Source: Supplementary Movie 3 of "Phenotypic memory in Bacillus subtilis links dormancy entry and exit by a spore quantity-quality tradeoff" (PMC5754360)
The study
The authors follow individual B. subtilis cells and spores by time-lapse microscopy through starvation and renewed nutrient supply, and ask whether a spore's history is related to its later revival. Revival is divided into germination (the spore loses its refractivity) and outgrowth (return to vegetative growth).

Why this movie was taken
It tests revival of spores made in a well-mixed shaken liquid culture rather than in microcolonies. Strain BIB1126 carries mCherry under the rapA promoter, a reporter of sporulation timing: weak fluorescence marks spores formed early, strong fluorescence spores formed late. Harvested, washed spores were placed on an agarose pad of sporulation medium, which alone supports neither germination nor outgrowth, and nutrient was added; which nutrient is not certain from the available text. Single panel; colours appear to be bright-field in red and mCherry in green (overlap yellow), as in the paper's figures. Printed clock 0 to 7 h; frame interval not confirmed. Scale bar 5 µm.

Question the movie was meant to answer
How do individual spores respond to the nutrient up-shift over time, and is the response related to their marker fluorescence?

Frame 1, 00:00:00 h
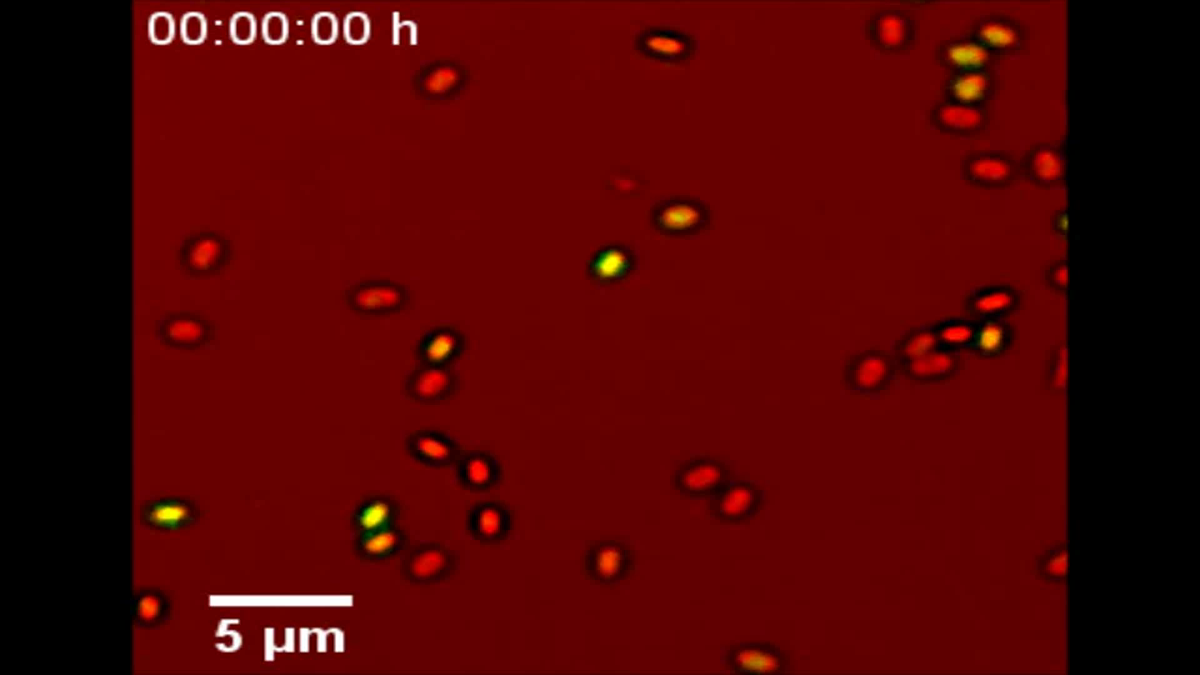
These are *Bacillus subtilis* endospores, dormant cells that each carry a protein pool inherited from the cell that made them. Low core water, with dipicolinic acid chelated to calcium, makes a spore refractile, while cortex and coat enclose it. In well-studied spores, nutrients bind germinant receptors in the inner membrane. Calcium-dipicolinate then escapes, cortex-lytic enzymes degrade the cortex, and the core rehydrates and loses refractivity. Outgrowth follows as metabolism and synthesis resume and the cell elongates out of its coat. RapA slows entry into sporulation by draining phosphate from the Spo0F relay, so PrapA-mCherry carried into the spore records when it formed. The experiment asks whether that record relates to revival after nutrient addition.

At clock zero no cell is growing: the roughly 35 bodies are scattered ovals about 1 to 1.5 µm long, with no rods or chains. The population is already mixed in history. Most spores carry little mCherry, suggesting early formation, while a few are strongly labelled and several intermediate, sometimes side by side on the same pad. Bright-field intensity also varies: some spores are brilliant with sharp dark rims, others duller. The dull ones may differ in hydration or have partly germinated already, but focal height could also contribute.

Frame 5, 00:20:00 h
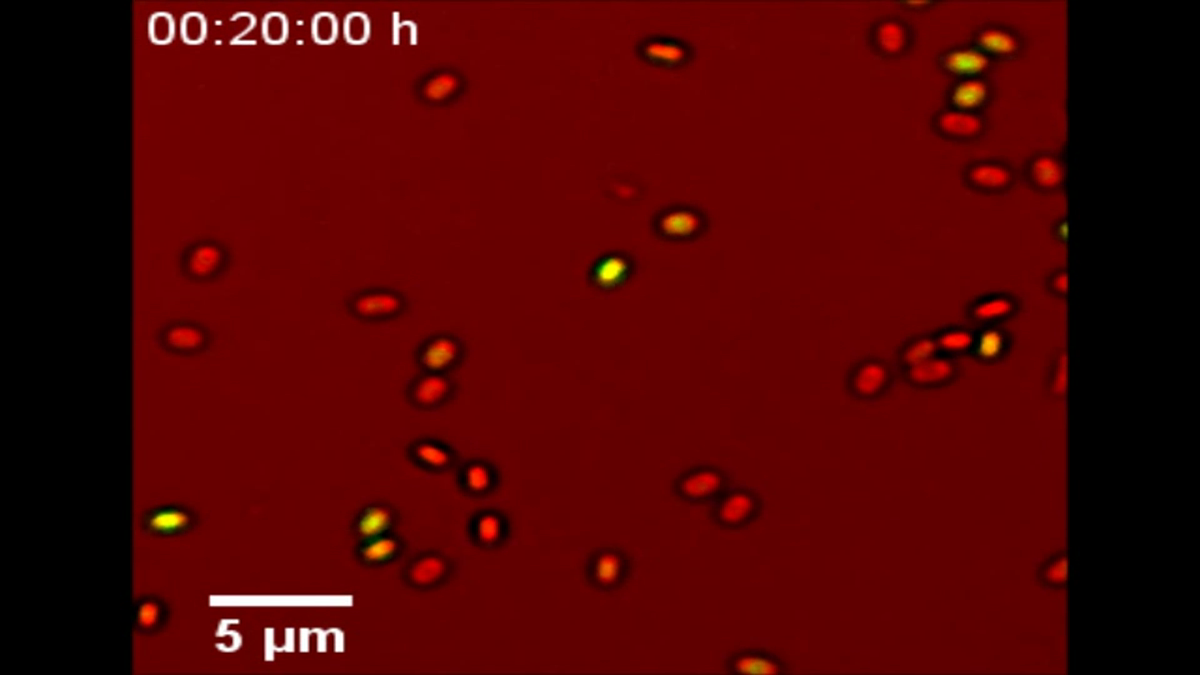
Germination has begun, but in only a couple of spores. The mCherry-carrying upper spore of the touching pair left of the field's centre has lost its bright core and sharp dark rim and looks slightly broader. The strongly labelled upper member of the pair nearer the scale bar has also dulled, while the spore touching it stays bright. Because neighbours keep their contrast, a focus shift is unlikely. Each core has probably released calcium-dipicolinate and taken up water as its cortex is degraded. In other studies this loss of refractility takes only minutes once a spore commits, so the variation lies mostly in the wait beforehand.

Both spores retain mCherry, so the signal is still largely inherited protein. They now resemble the spores that were dull at the start, making prior germination likelier for those. Other strongly labelled spores remain refractile, so two events cannot establish a link with mCherry. No spore has elongated: outgrowth has not started.

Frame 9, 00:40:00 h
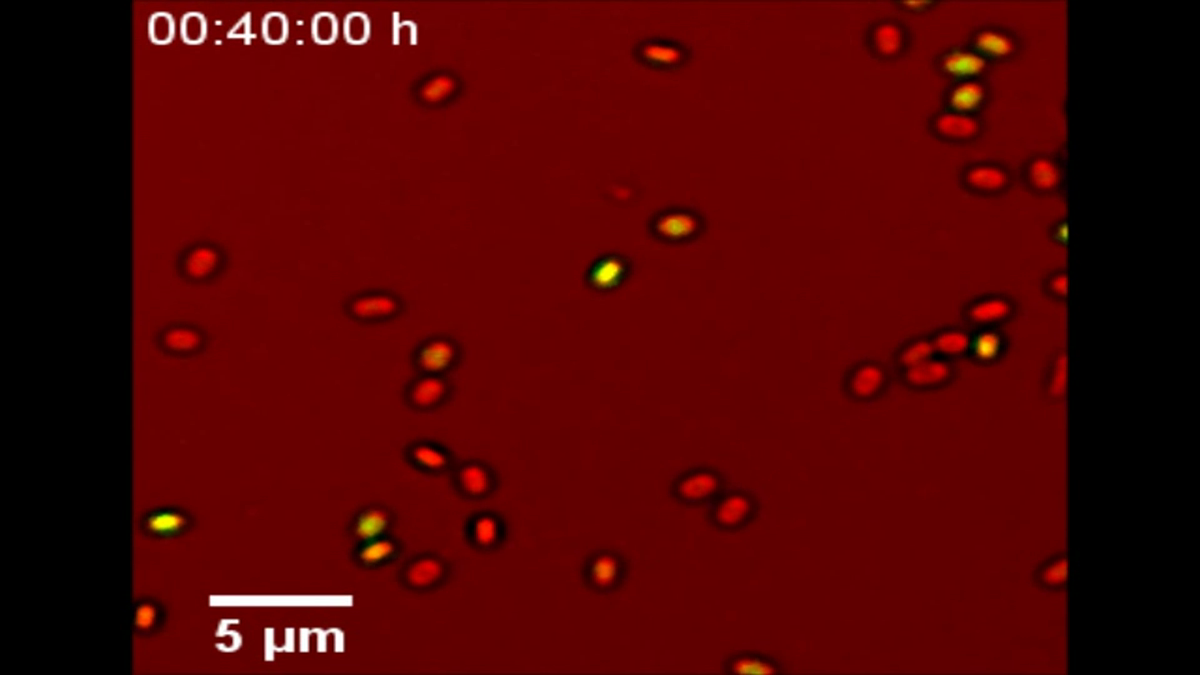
Germination continues one spore at a time. Within this 20-minute step, the middle member of the three weakly labelled, refractile spores left of centre has lost its bright core and dark rim and become rounder and broader, while the spores on either side of it stay refractile. In the cluster at the right, the weakly labelled spore touching the mCherry-rich one has also dulled. Both have probably released calcium-dipicolinate and taken up water as cortex lysis let the core expand. The cluster's uppermost spore has broadened by about a fifth but keeps most of its brightness, so it was probably caught partway through the same change.

Neighbours share the same pad, so the staggered timing probably reflects differences between spores, such as germinant receptor number, rather than nutrient access. Spores that resist germination do contain less of some receptor subunits and of GerD in other work (PMC3994143). Weak mCherry does not fix the moment of germination, since equally weak spores still wait, as do several strongly labelled ones.

No spore has elongated, including those already dull at clock zero. Loss of refractility is therefore clearly separable from outgrowth here; germinated spores may still be rebuilding metabolism and protein synthesis, or may lack what they need to grow.

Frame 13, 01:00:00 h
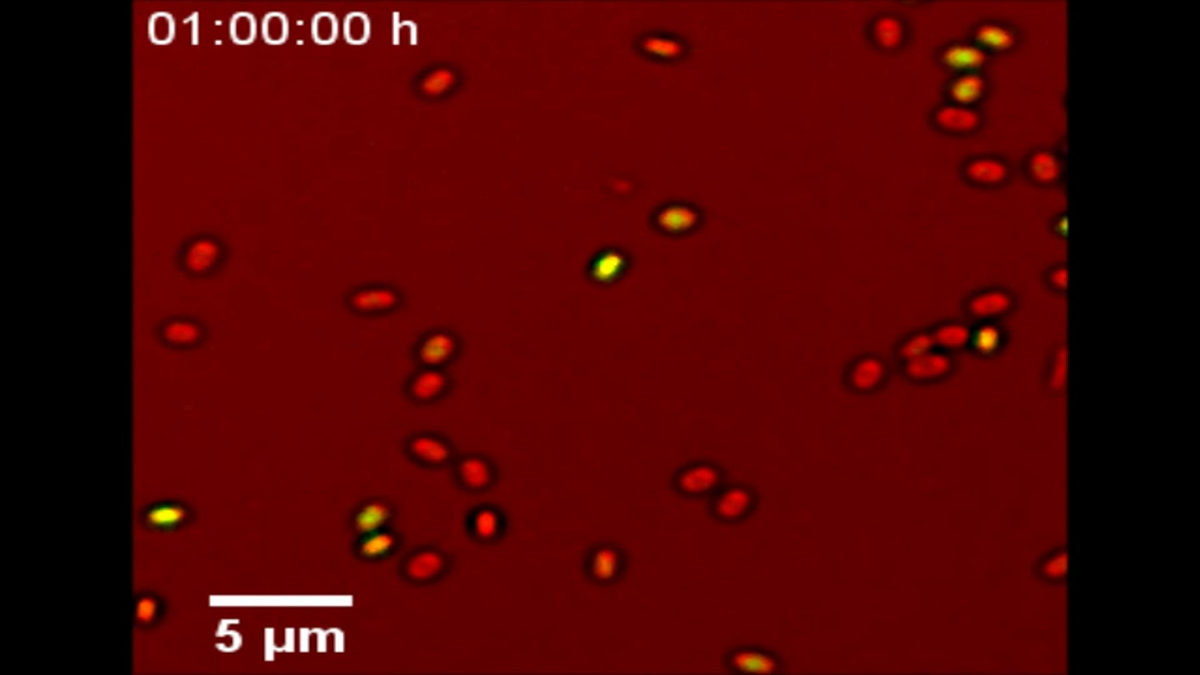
Germination continues at a trickle. Of the two spores still refractile in the weakly labelled trio left of centre, the upper one has now lost its bright core and dark rim and its body has widened, as expected when cortex hydrolysis lets the core swell with water. The lower one remains fully refractile. In the right-hand cluster, the uppermost spore, which had broadened while still bright, has now dulled as well, so its core hydration is probably complete. It too carries little mCherry.

The trio's similar mCherry but different waiting times again show that reporter level alone does not set when a spore germinates. Several of the most strongly labelled spores, including the one near the field's centre and the one at the left edge, still hold their refractivity, but they are too few to establish a trend.

Spores that were already dull have neither clearly elongated nor clearly changed in mCherry. Any metabolic restart or protein synthesis inside them has not yet produced visible outgrowth.

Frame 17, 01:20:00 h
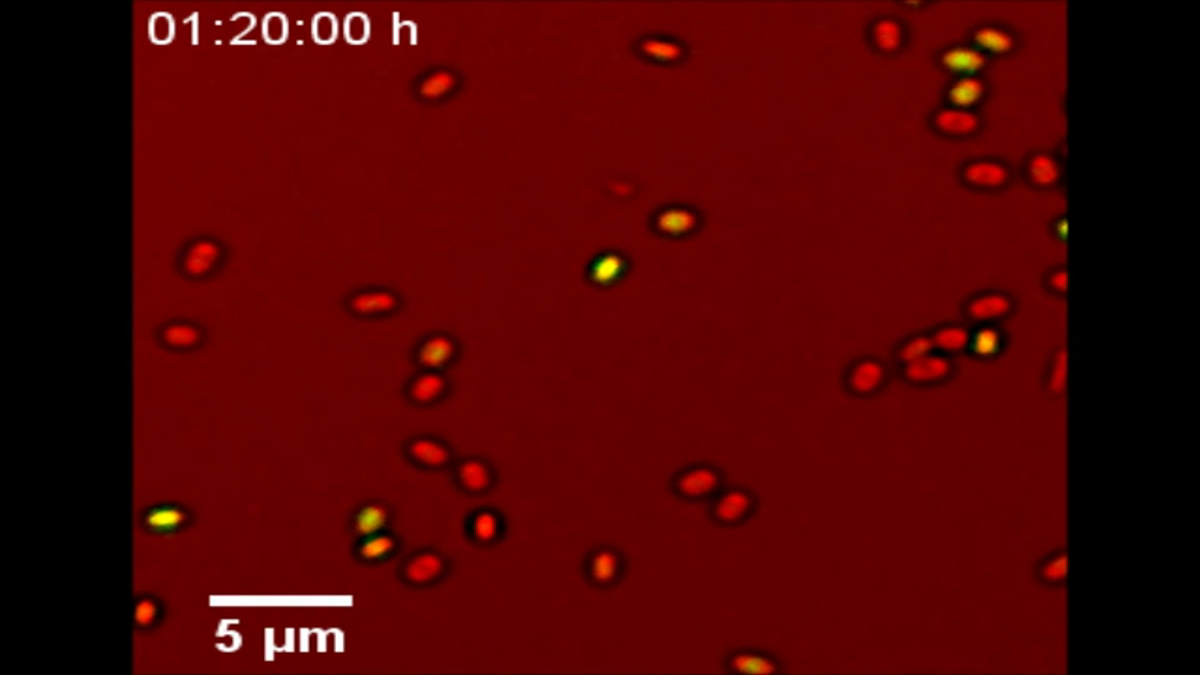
No further spore loses refractility in this step. The lower spore of the left-hand trio, the mCherry-rich spore in the right-hand cluster, and the strongly labelled ones near the centre and at the left edge all keep bright cores and dark rims. Their cortex is therefore probably still intact and their cores still dry, although nutrient-exposed neighbours germinated up to an hour ago.

One already germinated spore may be starting the next stage. The larger weakly labelled spore near the left edge kept its length for the first 40 minutes but has now lengthened by almost a tenth since 01:00, to about 1.2 µm, and its ends look more distinct. Swelling should have finished long ago in this spore, so new wall synthesis inside the coat is the likelier cause, though the change is still small.

The other germinated spores keep their oval outlines. In other B. subtilis work, outgrowth begins only after a period in which the rehydrated cell restarts metabolism and macromolecule synthesis. That may be happening here without changing cell shape, but stalled outgrowth for lack of a needed nutrient would look the same. mCherry is also steady, giving no sign of new rapA promoter activity. Several of the remaining refractile spores are mCherry-rich, but at least one weakly labelled spore is also waiting, so any link with spore history remains open.

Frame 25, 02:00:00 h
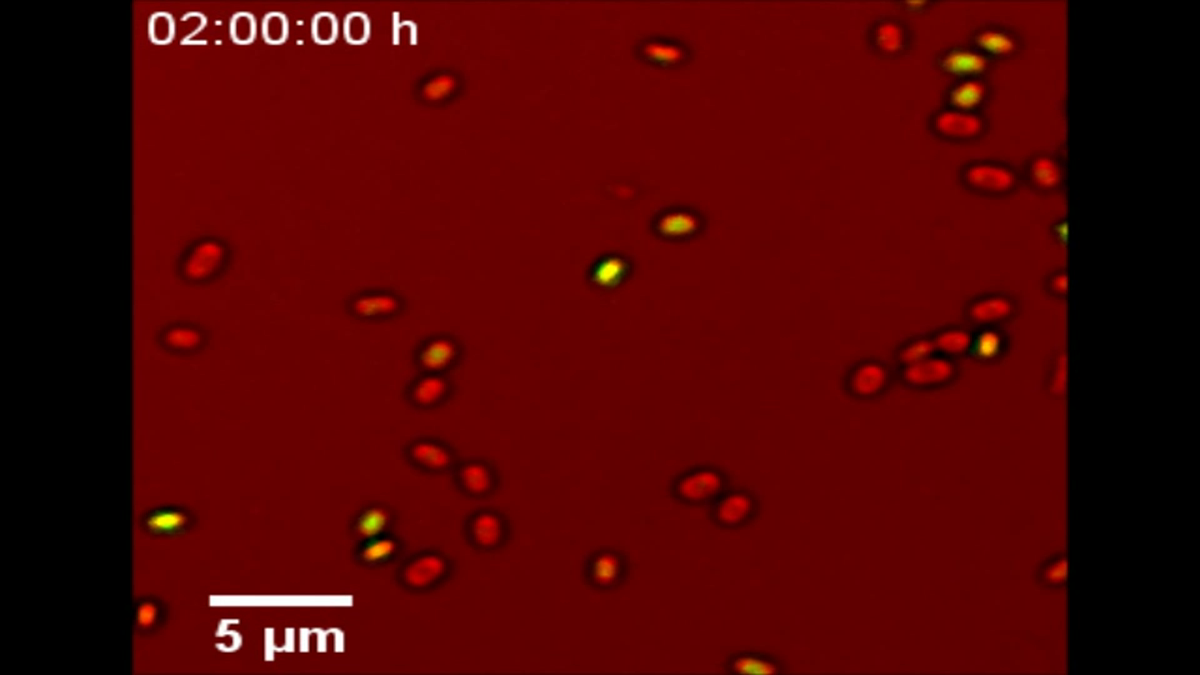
The last dormant spore of the left-hand trio has germinated: by 01:40 it had lost its bright core and dark rim and become broader, as expected when cortex hydrolysis lets the core hydrate. All three members therefore committed at different times despite similarly weak mCherry.

Several spores that germinated before the movie began are now entering outgrowth. The large one near the left edge, one to the right of the scale bar, two at upper right and the larger of the pair right of the lower centre have all lengthened, while most neighbours kept their size. The left-edge cell goes from about 1.1 to 1.4 µm between 01:00 and 02:00, steadily rather than in one jump. Their lengths were flat during the first 40 minutes or more, so core swelling was probably over, and resumed synthesis and wall growth stretching the coat explain the change better. No rod has emerged. A slight focus change may explain the general dimming at 02:00, but not such selective lengthening.

The enlarging cells all carry little mCherry. Germinated mCherry-rich spores have not visibly enlarged, and the strongest-labelled spores near the centre and at the left edge remain refractile. This hints that early-formed spores revive sooner, but the numbers are small.

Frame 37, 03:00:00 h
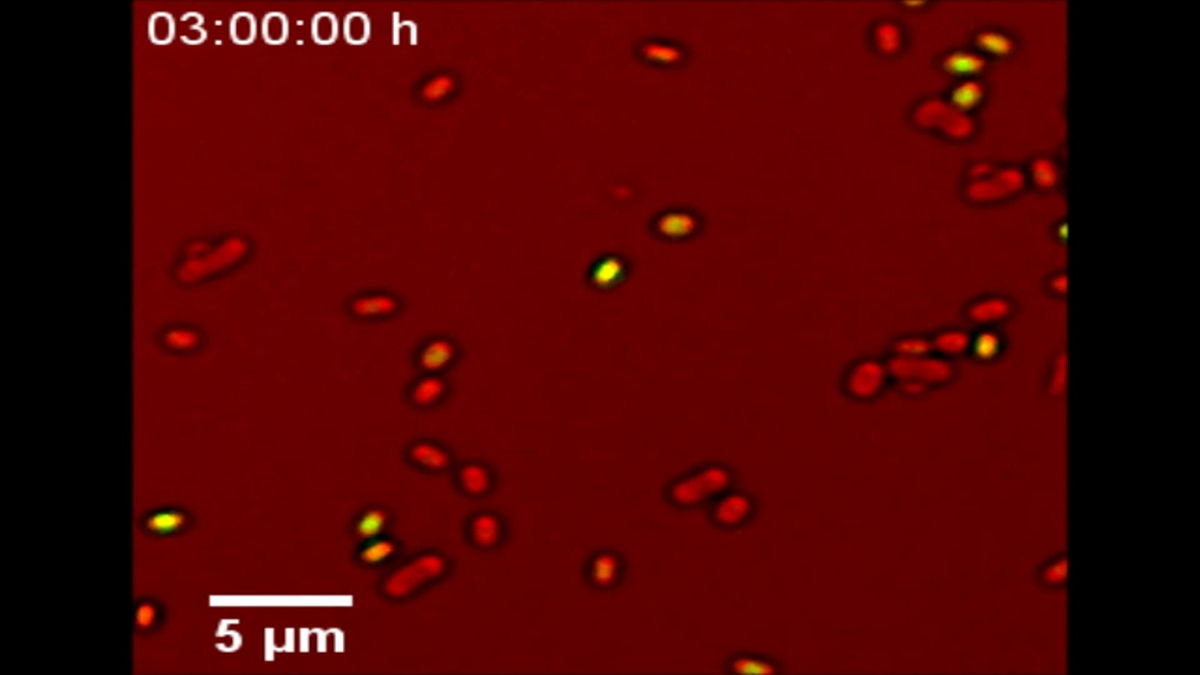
Outgrowth is now unmistakable: several weakly labelled cells are breaking out of their spore coats. The cell near the left edge emerges first, by 02:40, then lengthens to about 2.6 µm by 03:00, with a small remnant at its side that is probably split coat. Both enlarging cells at upper right and the lower cell of the right-hand cluster stretch smoothly until 02:40, then appear bent or flanked by similar fragments at 03:00. This suggests that wall synthesis and turgor strain the coat gradually until it gives way within one 20-minute step. The cell beside the scale bar has also become a short rod, without a visible remnant, and the larger cell right of the lower centre has stretched to nearly 1.9 µm but still looks enclosed.

Other germinated spores remain ovals, so this second step is staggered too. The strongest-labelled spores stay refractile and none of the mCherry-rich spores elongates, strengthening the hint that early-formed spores revive sooner.

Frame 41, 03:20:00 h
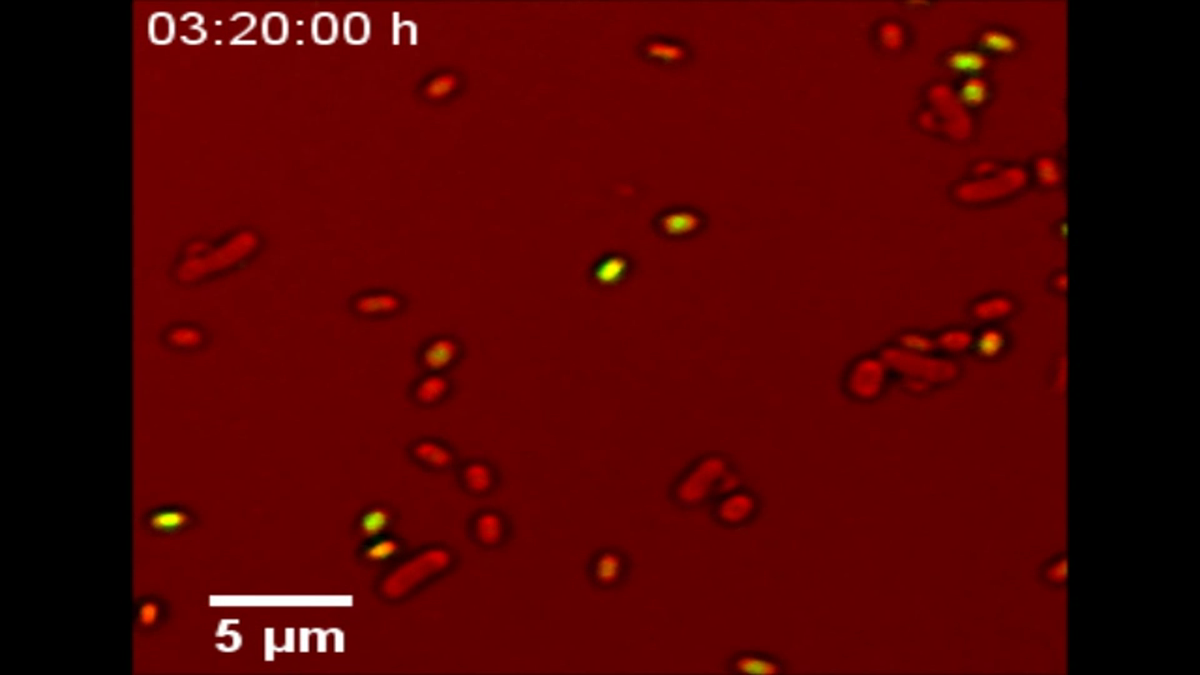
Outgrowth now passes from hatching to sustained rod elongation, while germination reaches an mCherry-rich spore. The lower emerging cell at upper right lengthens from about 2.1 to 2.6 µm beside its coat remnant, and the cells at the left edge and beside the scale bar lengthen too. Resumed wall synthesis under turgor probably drives this. The emerging cells under the stacked spores and in the right-hand cluster have changed angle and straightened as coat fragments separate from them, so their earlier bends were probably constraint by a partly opened coat. The enlarging cell right of the field's lower centre newly shows a fragment at its side, so it has probably just hatched.

In the right-hand cluster, the mCherry-rich spore has lost its bright core and heavy dark rim and broadened slightly, consistent with core hydration after more than three hours' wait. Late-formed spores can therefore germinate here, but so far only weakly labelled cells outgrow. The strongest-labelled spores near the centre and at the left edge remain refractile.

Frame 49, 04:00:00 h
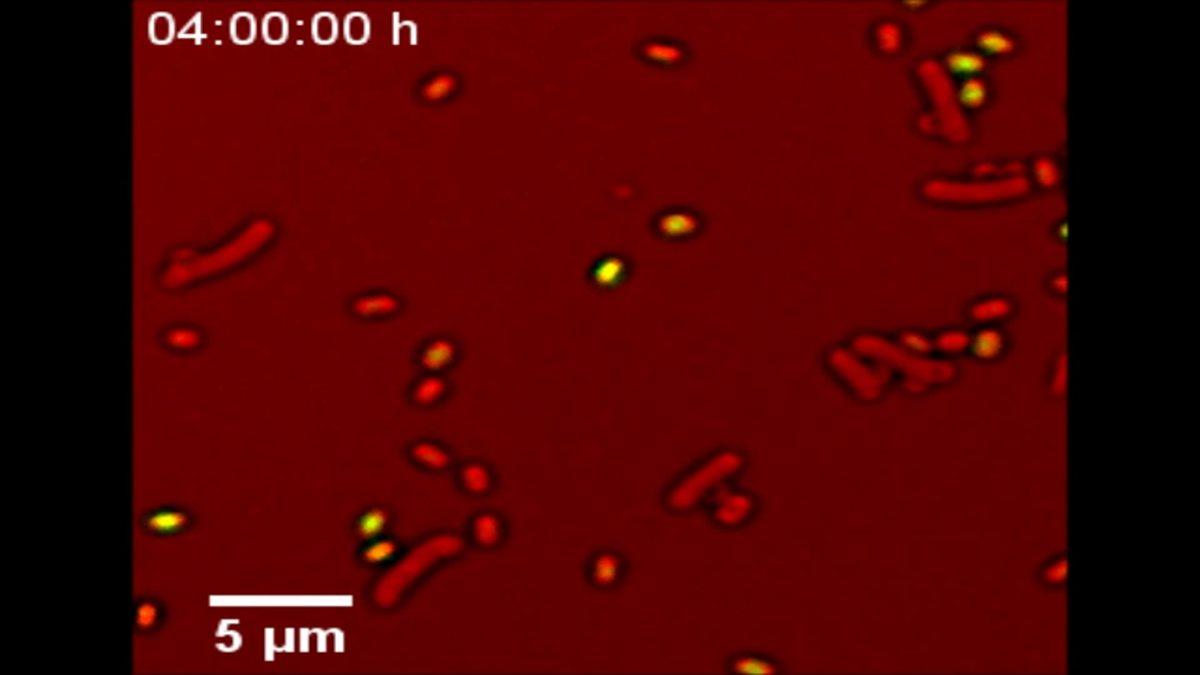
The outgrowing cells have moved into sustained rod growth, and another cell has joined them. The swollen oval at the left of the right-hand cluster becomes a short rod at a new angle by 03:40, with a probable coat flap at its lower end by 04:00; built-up turgor probably opened its coat. The left-edge cell lengthens from about 3.2 to 4.4 µm, and the lower upper-right cell from about 2.6 to 3.7 µm, while width barely changes, as expected if new wall is inserted along the sides. That pace would double length in roughly 80 to 90 minutes. No division is visible.

The mCherry-rich spore in that cluster broadens and its signal weakens and spreads, while other labelled spores stay steady. Core swelling probably dilutes the inherited protein, though degradation could contribute. This supports its germination, but it has not elongated.

Many weakly labelled germinated spores still remain ovals, so early formation does not ensure prompt outgrowth. The strongest-labelled spores near the centre and left edge remain refractile.

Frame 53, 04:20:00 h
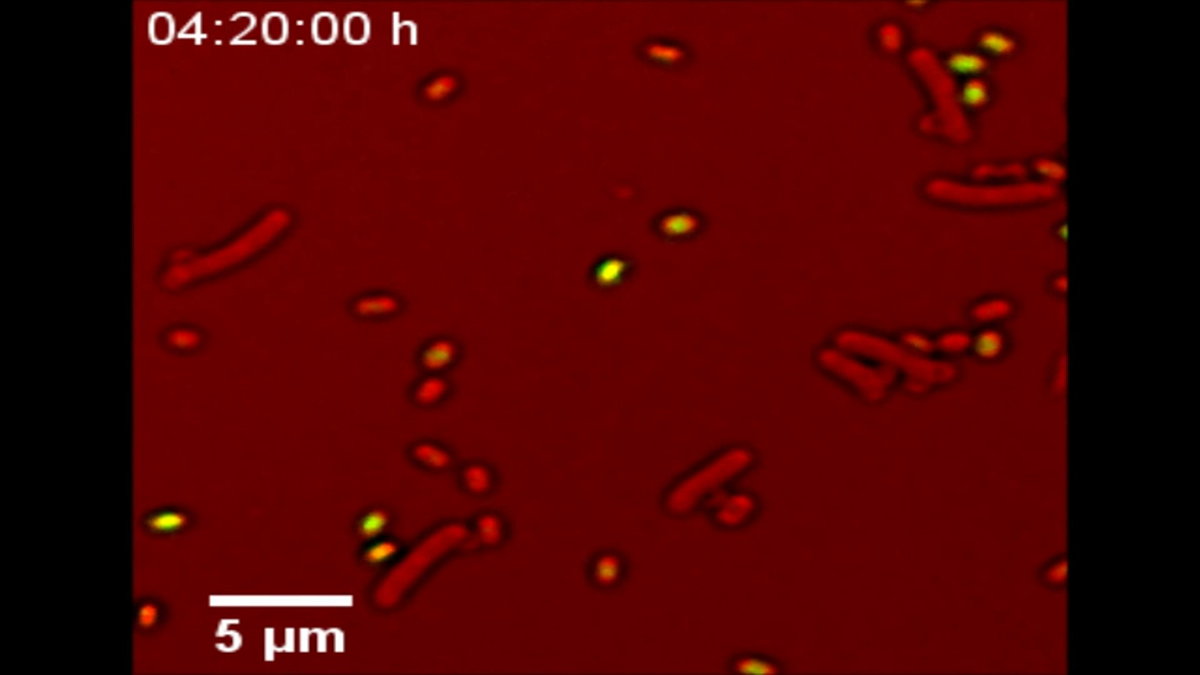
The outgrown cells are now simply growing as rods, with no further spore clearly germinating. The left-edge cell lengthens from about 4.4 to 5.1 µm, and the lower upper-right cell from about 3.7 to 4.7 µm, at nearly constant width. This fits continued wall insertion along the cylinder and doubling times of roughly 60 to 90 minutes. In several cells, the end beside the coat remnant stays put while the free pole advances, most clearly at the left edge and in the right-hand cluster, so the coat probably still anchors one end. The lower upper-right rod reaches the spore at its tip, which turns, probably because the growing cell pushes it.

No constriction is visible, so growth still runs ahead of division. The oval at the tip of the rod beside the scale bar gains a small adjoining fragment, possibly an opening coat or displaced remnant.

The swollen mCherry-rich spore has not elongated, and the strongest-labelled spores remain refractile; the rods show little mCherry.

